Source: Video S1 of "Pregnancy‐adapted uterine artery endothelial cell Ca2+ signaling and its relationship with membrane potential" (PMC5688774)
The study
The authors culture endothelial cells from uterine arteries of pregnant (P-UAEC) and nonpregnant (NP-UAEC) ewes, stimulate confluent monolayers with ATP, and image intracellular calcium and membrane potential together to ask how the two are related.

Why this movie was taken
It lets calcium be viewed across a whole field of P-UAEC after 100 µmol/L ATP, for comparison with NP-UAEC. Cells are loaded with Fura-2; each pixel shows the 340/380 nm ratio (higher when calcium is higher) in pseudocolor, display range 0 to 2; no color key is given. DIBAC4(3), the membrane potential dye, is also present but not shown. Single panel, 20× objective, scale not given. Stated video time 329–518 s, in the sustained phase after the initial ATP response; ratio images were acquired every 2 s. About half the frames are repeats.

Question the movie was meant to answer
How does calcium change over time and across the field, and how do neighboring cells' changes relate to each other?

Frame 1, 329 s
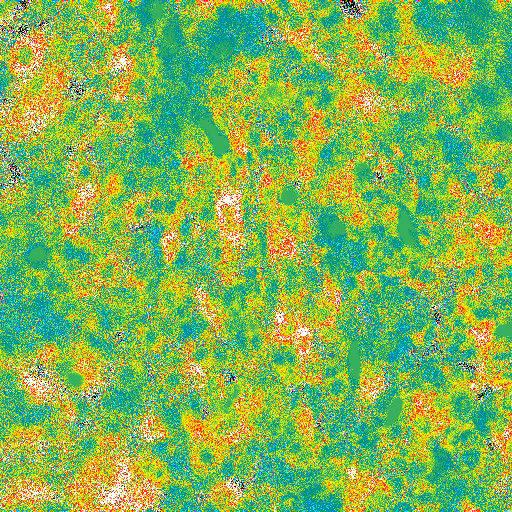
This is a confluent sheet of endothelial cells, taken to be from the uterine arteries of pregnant ewes, about five and a half minutes into the recording and in the sustained phase of its ATP response. In uterine artery endothelium, ATP is known to act mainly through P2Y2 receptors: Gq activates phospholipase C, IP3 releases calcium from the endoplasmic reticulum, and entry channels, including TRPC3 coupled to the IP3 receptor, keep the response going. Pumps clear the calcium between rises. Connexin 43 gap junctions link neighbours, and their stronger coupling in pregnancy supports repeated calcium bursts that help drive nitric oxide production and vasodilation. The movie can show whether such bursts recur and whether neighbours share them.

At this moment the monolayer is not uniformly activated. Assuming the warm-to-white end of the scale means a higher Fura-2 ratio, single cells and small groups hold raised calcium beside cells that are much lower. Several high cells form a ring around a lower centre, probably cytoplasm around a nucleus. This patchwork would fit cells caught at different phases of bursting, but fixed differences in response or dye loading could look the same. The smooth, noise-free bodies are probably saturated, heavily loaded cells, so their ratio cannot be trusted.

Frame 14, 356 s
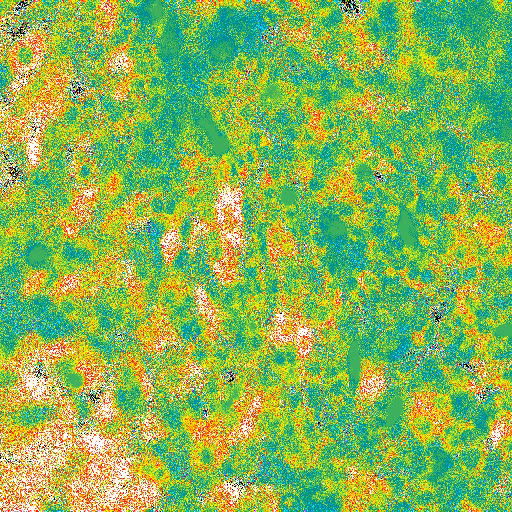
Calcium is now bursting in a cluster of neighbouring cells at the lower left, while a group at the upper right falls back toward a lower level over the first half of the interval. The lower-left burst is clear by about 347 s, first in cells near the corner. Within the next few seconds, separate cells around it rise too, each with its own outline, and the cluster is still high at 356 s. Farther up the left side, a narrow cell rises only at the end.

This staggered recruitment fits IP3 or calcium passing through gap junctions and triggering store release in the next cell. Independent bursts that happen to overlap, or released ATP, could look similar. It is not a smooth wave, since some cells beside the cluster stay low, perhaps refractory or poorly coupled. The upper-right fall probably reflects pumps outpacing release and entry.

These changes argue against fixed differences for the cells involved, though several central cells remain high throughout.

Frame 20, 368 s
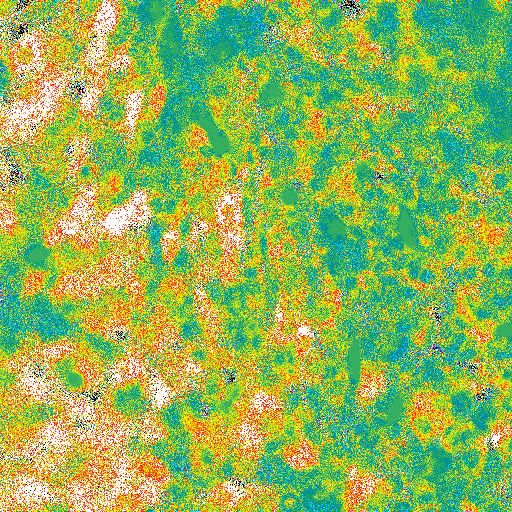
Calcium bursting now involves much of the left half of the sheet, while the right half changes little. Cells switch on one after another. An elongated cell midway up the left side rises by 360 s, its inner neighbour is only partly up at 364 s and peaks by 368 s, just as the first cell begins to dim. Farther up, a group near the edge climbs by 364 s, and separate narrow cells beside it rise only at 368 s.

Delays of about 4–8 s fit IP3 or calcium crossing gap junctions and restarting store release in each neighbour, though released ATP could do the same. A band of cells above the lower-left cluster stays low, so no single front swept upward; either separate foci fired or the signal went around.

Bursts also end individually: the narrow cell high at 356 s has fallen by about 364 s, and a central pair declines, probably as clearance overtakes release and entry. That central fall weakens the case for fixed high cells there.

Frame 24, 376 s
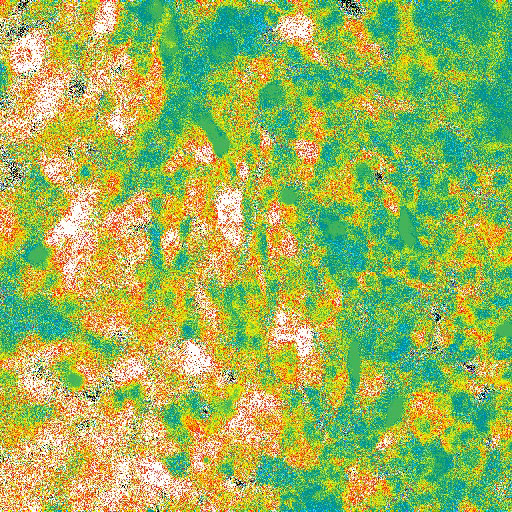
Calcium bursting is now recruiting cells in the middle of the sheet, while most of the right side and the low band on the left stay quiet. By 372 s a cell in the lower middle has switched on, and a central cell that was only a small spot at 368 s is climbing. By 376 s separate cells farther up, including one near the top, have risen too. Gap-junction spread could contribute, but these scattered cells have no visible front linking them, so independent IP3-driven release, all under the same ATP, is equally plausible.

Single cells also differ in timing. A round cell at the upper left peaks by 372 s and is just starting to fall at 376 s, and the inner neighbour from the last note dims by 372 s. The elongated cell beside it, which had begun to dim, strengthens again, as does a tall central cell. These may be second bursts, with stores partly refilled, or renewed input from neighbours; incomplete falls mean entry could also be sustaining them.

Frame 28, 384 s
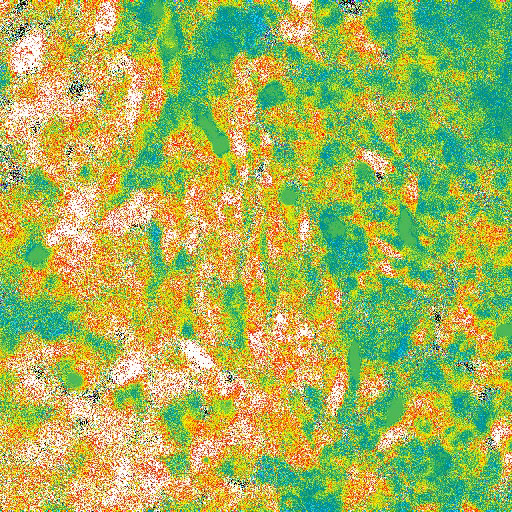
Calcium bursting has now worked its way from the left edge of the sheet to its middle and is starting to reach the right half. Newly active patches at the far left typically first fired at about 368 s, those near the middle at about 380 s. A slowly spreading or unevenly delivered stimulus could do this, yet at the margin cells join singly rather than as a smooth front. A narrow cell at the near edge of the right half, low in the field, is up by 380 s, and by 384 s separate small cells farther across have risen. The upper right corner and the low band on the left stay quiet. Each cell therefore probably fires on its own IP3-driven cycle once it is brought past threshold.

In the centre, activity looks more like a handover. The tall cell falls sharply by 380 s to an intermediate level, probably as clearance overtakes release while entry holds the remainder. Long, narrow cells beside and above it rise by 380 s, and the upper one is still high at 384 s. Gap-junction spread would fit, but new images arrive only every 4 s here, too coarse to prove who triggered whom.

The round upper-left cell, which I said was starting to fall, is high throughout again, so that dip was brief.

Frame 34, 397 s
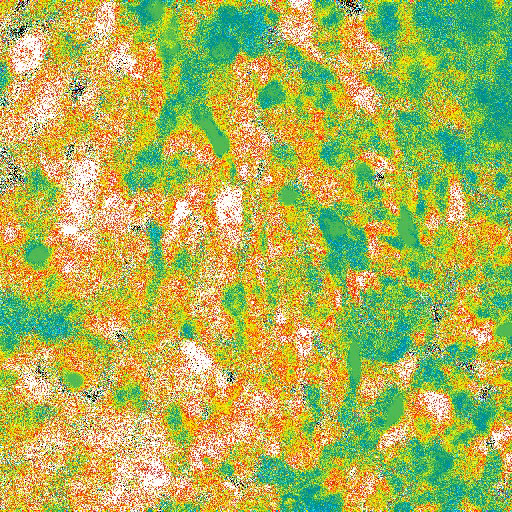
The sheet is still recruiting cells on its right side, while individual cells elsewhere show that a burst can end and restart within seconds. The tall central cell, intermediate at 384 s, is high by 389 s, down at 393 s and high again at 397 s. That weakens my handover reading: it probably runs its own cycle of IP3-receptor release, brief inactivation and pump clearance, with entry topping up the stores. With new images only every 4 s, its true period could be shorter.

On the right, a small cell toward the top fires by 393 s, and by 397 s raised calcium extends from it toward cells above. Gap-junction spread could do this. Yet a far-right cell and a rounded one lower down also peak by 397 s without a visible link, which suggests independent firing. The narrow cell recruited at 380 s has dropped by 389 s. The upper right corner and left band stay low, perhaps weakly responsive cells.

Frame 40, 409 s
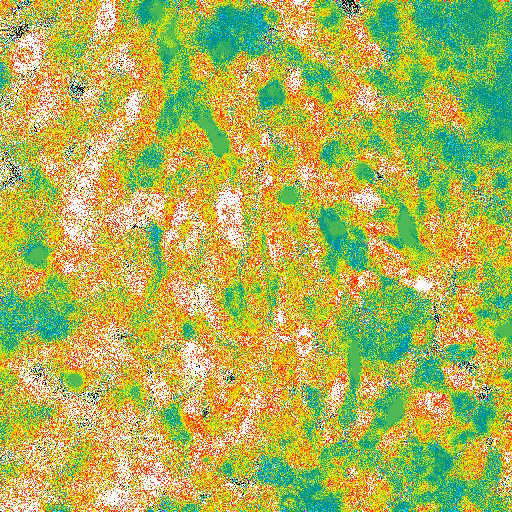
Cells in the right-centre of the sheet are now bursting in short turns, and one burst looks like it travels. An elongated cell, or two cells end to end, brightens by 401 s, strengthens at 405 s, and by 409 s raised calcium extends to its outer tip, now the strongest point. Local release from the endoplasmic reticulum could be setting off IP3 receptors further along; if there are two cells, gap junctions could carry the signal between them.

Nearby, a cell that peaks at 401 s is lower by 405 s, with its activity shifted toward one side. By 409 s its burst has faded, but its calcium stays well above the low level it held before about 389 s, so entry is probably supporting a raised floor between bursts. The far-right cell that peaked at 397 s falls by 401 s, and the rounded one lower down drops too. Clearance thus ends individual bursts within one or two new images.

On the left, a slender cell fires by 409 s directly above one that stayed high, suggesting coupling without proving it. The tall central cell dips at 401 s and recovers again, supporting its own cycle, while the upper right corner and left band stay low.

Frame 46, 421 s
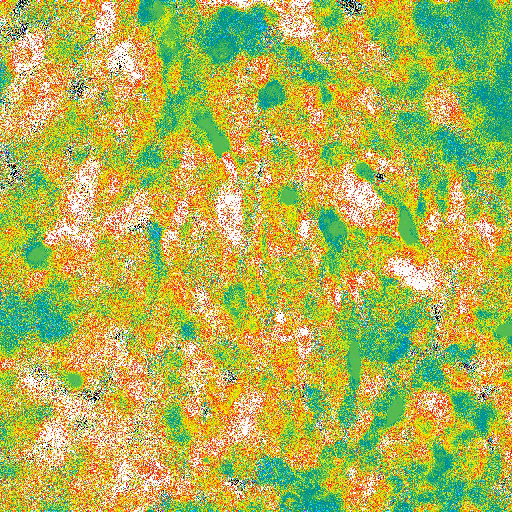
Cells now alternate between bursts and a raised floor rather than returning to their resting level. In the elongated right-centre cell, calcium in the inner part sinks from 409 to 417 s while the outer tip stays high, and by 421 s the whole cell fires. That is about 16 s after the inner part last peaked. The tall central cell is down at 413 and 417 s and back up by 421 s, about 12 s after its last burst. This fits repeated IP3-receptor release with partial clearance and recovery between bursts, with entry probably holding the floor. Their matching restarts don't prove coupling, because the cells are far apart and their intervals differ.

Between them, a cell that was a small spot at 409 s fires strongly by 413 s and is still high at 421 s. A second cell nearby, toward the centre, peaks only at 417 s and has fallen by 421 s. Coupling could explain that delay, but no front links them.

The slender left cell drops by 413 s while the cell below stays active. The low right-centre patch, the upper right corner and the left band show no rise beyond the small shift shared with the saturated bodies, so they remain quiet.

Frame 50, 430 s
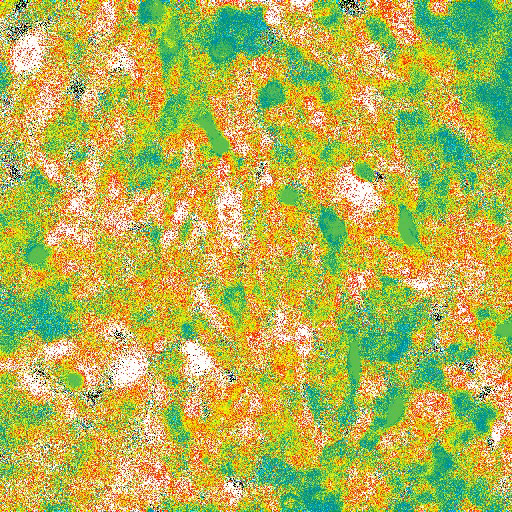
Three separate cells in the lower left fire within a single new image. They are only moderate at 426 s, but by 430 s a rounded cell, a second cell across a low gap, and a short cell toward the left edge are all near the top of the scale. So fast a rise fits regenerative IP3-receptor release. Their near-synchrony could reflect gap-junction coupling, but lower cells lie between them and 4 s sampling hides any order, so chance overlap of independent cycles remains possible. Closer to the corner, cells high at 421 s have dropped by 426 s, probably through clearance, so activity within the region has changed hands.

The round upper-left cell rebounds by 426 s and stays high. The tall central cell drops at 426 s and partly recovers by 430 s, supporting repeated cycling, while the elongated right-centre cell subsides over both images. Near the upper right corner, an elongated cell beside the quiet patch rises by 430 s, so that region's edge can respond; the patch itself and the left band stay low.

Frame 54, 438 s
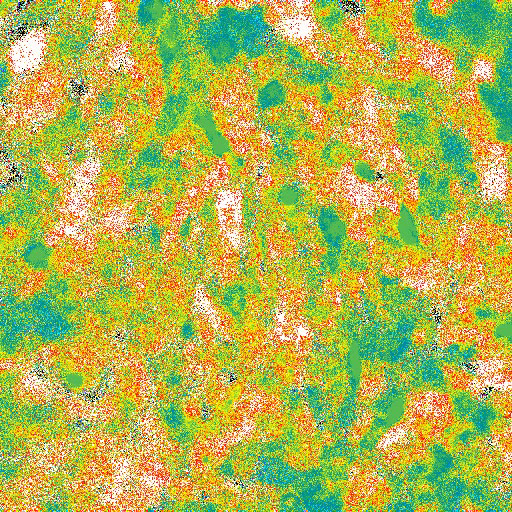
Recruitment has now reached the far right of the sheet, about a minute after the far left. By 434 s two cells there fire in the same image, a small round one beside the upper-right quiet patch and a larger one farther down, and both are still high at 438 s. Neither had burst since the movie began, although ATP was present throughout. Low cells lie between them, so no front links them. The round cell shows again that the quiet patch's margin can respond, though the patch itself and the left band remain low.

The three lower-left cells that fired together at 430 s end their burst together, falling by 434 s and again by 438 s, probably through clearance and IP3-receptor inactivation. Their previous peaks did not line up: the rounded cell's was at 417 s, the short cell's at 413 s and the second cell's near 397 s. Chance overlap of separate cycles is therefore at least as likely as coordination through gap junctions.

On the left, an elongated cell brightens at its lower end by 434 s and farther up by 438 s, possibly a wave of release along the cell or into a neighbour. The tall central and round upper-left cells dip, then recover, continuing their repeated bursts.

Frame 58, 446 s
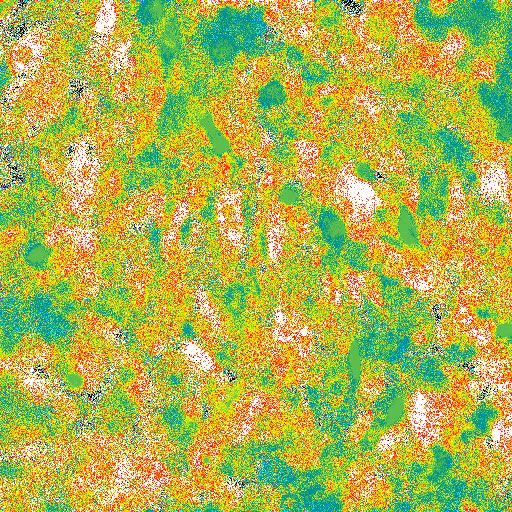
Release is now travelling along a slender cell beside the tall central one. Raised calcium appears as a spot near the slender cell's upper end by 442 s and reaches well down its length by 446 s. This fits a wave in which calcium sensitises IP3 receptors farther along the endoplasmic reticulum. The tall cell was near the top of the scale at 438 s and fades stepwise to a rim around a lower centre. Gap-junction input from it could have started its neighbour, but a darker strip lies between them.

Elsewhere, a lower-middle cell is partly up by 442 s and fires strongly by 446 s, and a rounded right-side cell builds in the same two steps. A small right-centre group fires by 442 s but is already subsiding, so its clearance soon overtakes release. The round upper-left cell and the small cell beside the upper-right quiet patch also decline. Falls and rises in the same images argue against sheet-wide pacing. The upper-right patch and left band stay low.

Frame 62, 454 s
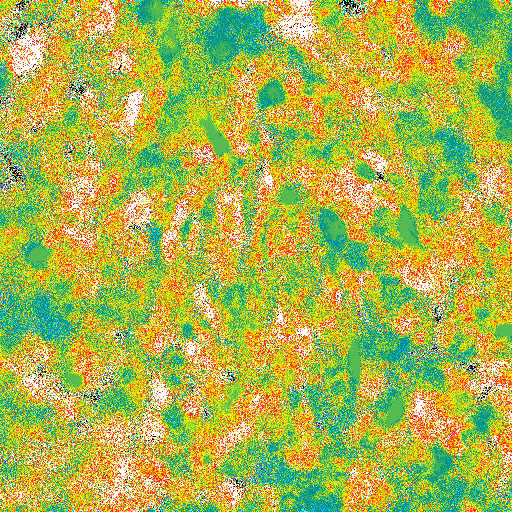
Release has swept the slender central cell from its upper to its lower end and is already ending. The upper part was highest at 442 s, the lower part at 446 s, and both are falling at 450 s. This supports the regenerative wave in the last note, with clearance and IP3-receptor inactivation probably following behind it. At 450 s calcium peaks just beside the lower end, in an adjoining cell, and that subsides by 454 s. Gap-junction handover is possible, but this neighbour had already burst at 389, 405, 417 and 434 s, so its next turn was due. The tall neighbour fires again at 450 s and is weakening by 454 s, so its own cycle continues.

In the lower left, a small area rises by 450 s, then a cell just above it peaks by 454 s, as gap-junction spread might produce. The lower-middle cell nearby has been declining since 446 s, so direct handover from it is possible but unproven.

The round upper-left cell rebounds strongly by 450 s. By 454 s, a narrow cell farther down and another near the top of the sheet fire without a visible link. The near-top cell has burst about every 12–16 s since 376 s, a clear sign of a cell-autonomous cycle. Calcium in the right-centre and far-right bursting cells declines, while the upper-right patch and left band stay low.

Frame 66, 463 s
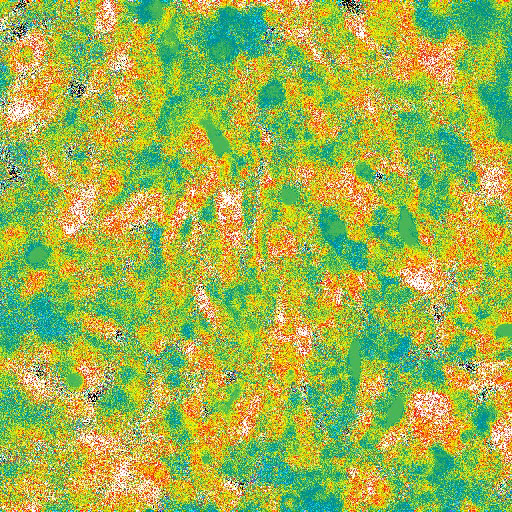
Three cells across the left and centre of the sheet burst together, then decline together. By 458 s an elongated left-hand cell, its inner neighbour (already partly high) and the tall central cell are near the top of the scale, and by 463 s all three have weakened. Coordination, perhaps through gap junctions, is possible. Less active cells separate the tall cell from the others, though, and its restart about 8 s after the last sits at the limit of what 4 s sampling can resolve. Saturated bodies across the field dip briefly in the 463 s image too, so a shared offset exaggerates the common fall.

The round upper-left cell falls to a rim around a lower centre, while calcium peaks just below it by 463 s, in an adjoining cell or its own far end. That area peaked about every 16 s from 368 to 434 s, without a fixed delay from the round cell, so spread is only one explanation. In the lower left, one small cell subsides as another beside it fires at 458 s and is over by 463 s, so release can end within one new image.

On the right, a far-edge cell and a group near the upper corner rise by 463 s without a visible link. The quiet patch and left band stay low.

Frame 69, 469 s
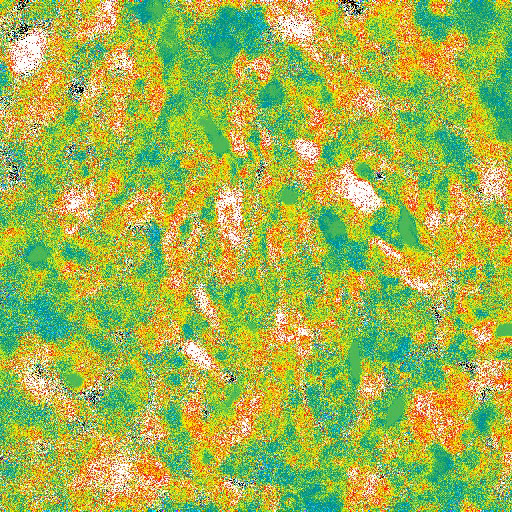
A burst can now be seen both ending within one new image and lasting longer, depending on the cell. A small cell left of the tall central one fires by 465 s and has fallen by 469 s, so clearance quickly overtakes its release. A right-centre cell, already moderately raised, is near the top of the scale at 465 s and still there at 469 s, suggesting longer release or entry supporting it.

The round upper-left cell stays a rim at 465 s and fires strongly by 469 s, as calcium just below it subsides. Recovery of its IP3 receptors or store probably permits this.

The tall central cell strengthens a little by 469 s, but neither the elongated left cell nor its inner neighbour follows. That weakens the coordination I raised for those three.

New bursts at 469 s, near the top, in the lower middle and along a slender right-side cell, share no visible front, favouring independent cycles. The quiet patch and left band stay low.

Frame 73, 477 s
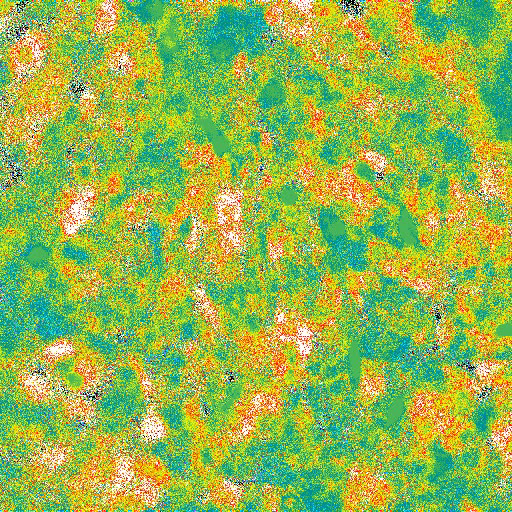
Calcium release is changing hands again among neighbours in the lower left. A slender cell toward the centre, near the top of the scale at 469 s, has dropped by 473 s, so clearance ended its burst within one new image. The parallel cell above it stays high through 473 s and fades only by 477 s. At 477 s, a short cell just below the quiet left band and a rounded cell nearer the centre fire strongly. The short cell had shown only a small raised spot at 473 s, probably where release began. Low cells separate the two, so coupling is unproven.

In the right-centre, the cell that stayed high at 469 s declines over both images, and a small cell beside it fires by 477 s. Gap-junction handover is plausible there.

The tall central cell dips at 473 s and recovers at 477 s, as the elongated left cell peaks. The left cell showed no clear matching dip, so coordination between them stays weak. The round upper-left cell falls back to a rim.

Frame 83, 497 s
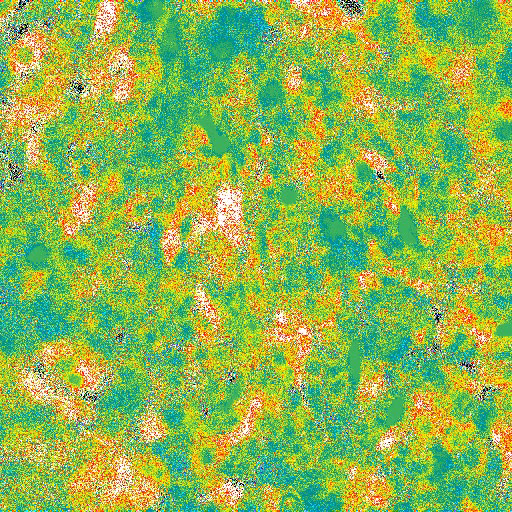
The round upper-left cell is bursting less often. It fires strongly at 485 s, 16 s after its 469 s burst, and that one came about 20 s after 450 s, whereas between 413 and 450 s it peaked about every 12 s. Slower refilling of its store or falling IP3 could lengthen the cycle. The cell near the top also fires at 469 and 485 s, keeping its roughly 16 s interval. As the round cell sinks back to a rim, calcium rises just below it by 493 s. No such rise followed its 469 s burst, so regular spread from it is not supported.

In the lower left, one of the smooth, probably saturated bodies, beside the short cell, fires by 481 s, peaks at 485 s and fades through 497 s. Its ratio had hardly moved before. A large rise probably dims its 380 nm signal enough to leave saturation, so these cells can show strong bursts but hide small ones. The short cell peaked just before it, a plausible handover, but fires again at 493 s without re-exciting it.

On the right, a small cell peaks at 481 s, then by 485–489 s cells farther out rise, including a far-right cell that fades by 497 s. Part of the low region along the upper right edge steps up between 493 and 497 s, with a small hot spot. That part is therefore responsive, contrary to my suggestion of weakly responsive cells; the corner itself and the left band stay low.

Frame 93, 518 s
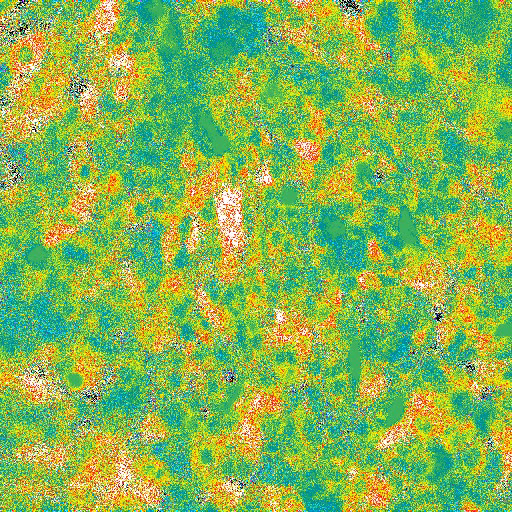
Calcium rises in the elongated left cell and then appears beside it. The cell reaches the top of the scale by 502 s, strongest at its lower end, and weakens by 506 s; a short cell touching that end peaks at 510 s and fades by 518 s. This order fits IP3 or calcium crossing gap junctions. However, the elongated cell's strong bursts at 458 and 477 s raised no such response in the short cell, so a separately timed burst is as likely. The tall central cell does the opposite, dipping at 502 s and recovering by 510 s, which further weakens the coordination I raised between these two.

In the right-centre, a cell fires at 514 s and has largely subsided by 518 s, so release and clearance can be completed within a few seconds. The round upper-left cell does not burst again after 485 s, so its cycle has lapsed rather than merely slowed. The region along the upper right edge that stepped up by 497 s stays raised to the end, unlike the brief bursts elsewhere, which suggests maintained entry or release there. The left band stays low.

More than eight minutes in, cells still burst asynchronously, but fewer do so and the sheet is close to its starting pattern. The recruitment that crept from left to right over about a minute has largely receded.

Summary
ATP receptors drive IP3-dependent calcium release in these endothelial cells, entry helps sustain it and pumps clear it; this is known from other work. Here, during the sustained phase, calcium changes on two timescales.

Individual cells burst repeatedly, each burst lasting about 4–12 s and often recurring every 12–16 s. A cell near the top burst eight times between 376 and 485 s. The round upper-left cell peaked about every 12 s from 413 to 450 s, then at 469 and 485 s, then stopped.

More slowly, cells that were quiet are recruited into bursting from left to right. First bursts come typically at about 368 s at the far left, 380 s near the middle and 433 s at the far right. Several recruited cells then hold a raised floor between bursts for about a minute before falling back, and by 518 s the sheet resembles its start. Saturated bodies everywhere shift up and down together, highest near 441 s, and the companion movie's bodies do much the same. A shared offset, perhaps instrumental, therefore inflates the field-wide swell, especially on the right. The left-right order survives its subtraction, and the right-side cells' bursts are far larger than it.

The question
Partly answered. Calcium spreads as a slow regional recruitment, but within it neighbours mostly burst on their own clocks. After one cell bursts, a cell next to it is hardly more likely to burst in the next image than a distant cell (about 7% against 5%). Clear passage is seen inside cells: along the slender central cell (442–446 s) and along the elongated right-centre cell, or a pair (401–409 s). Apparent handovers did not repeat: the area below the round cell kept no fixed delay, and the short cell beside the elongated left cell did not follow its 458 and 477 s bursts. Three lower-left cells that matched at 430 s had peaked separately before.

New images mostly every 4 s, noise and no blocker leave weak coupling unresolved. The companion movie, presumably nonpregnant cells, recruited about 8% of its area against 23% here, without left-right order. With one field each and inferred file identities, that is only a hint about pregnancy.

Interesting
1. Recruitment takes about a minute to cross the field, much slower than the wave inside one cell. It could reflect slow IP3 or ATP spread, uneven ATP delivery, or a shared shift in entry. The delay is fairly clear; the cause is not. Reversing the addition side, apyrase, and connexin 43 knockdown would separate these. Carbenoxolone would mislead, because in arterial endothelium it blocks IP3-evoked release itself (PMC9328419). The unseen DIBAC4(3) signal could show whether membrane potential moves with recruitment.

2. Many of the same cells are highest at 329 and 518 s, including the tall central cell and the lower-left group, where recruitment began. They may have more receptors or IP3-sensitive stores. I am moderately sure of the persistence, but dye loading could contribute. Repeat ATP, calibrate each cell, then stain for P2Y2 and IP3 receptors.

3. The low left band and a top-centre patch stay low throughout, beside active cells. They may be poorly coupled or weakly responsive. A saturated lower-left body that fired only at 481–497 s shows that dye overload can hide all but large bursts. Ionomycin and lower dye loading would test the dye, and dye transfer would test coupling.

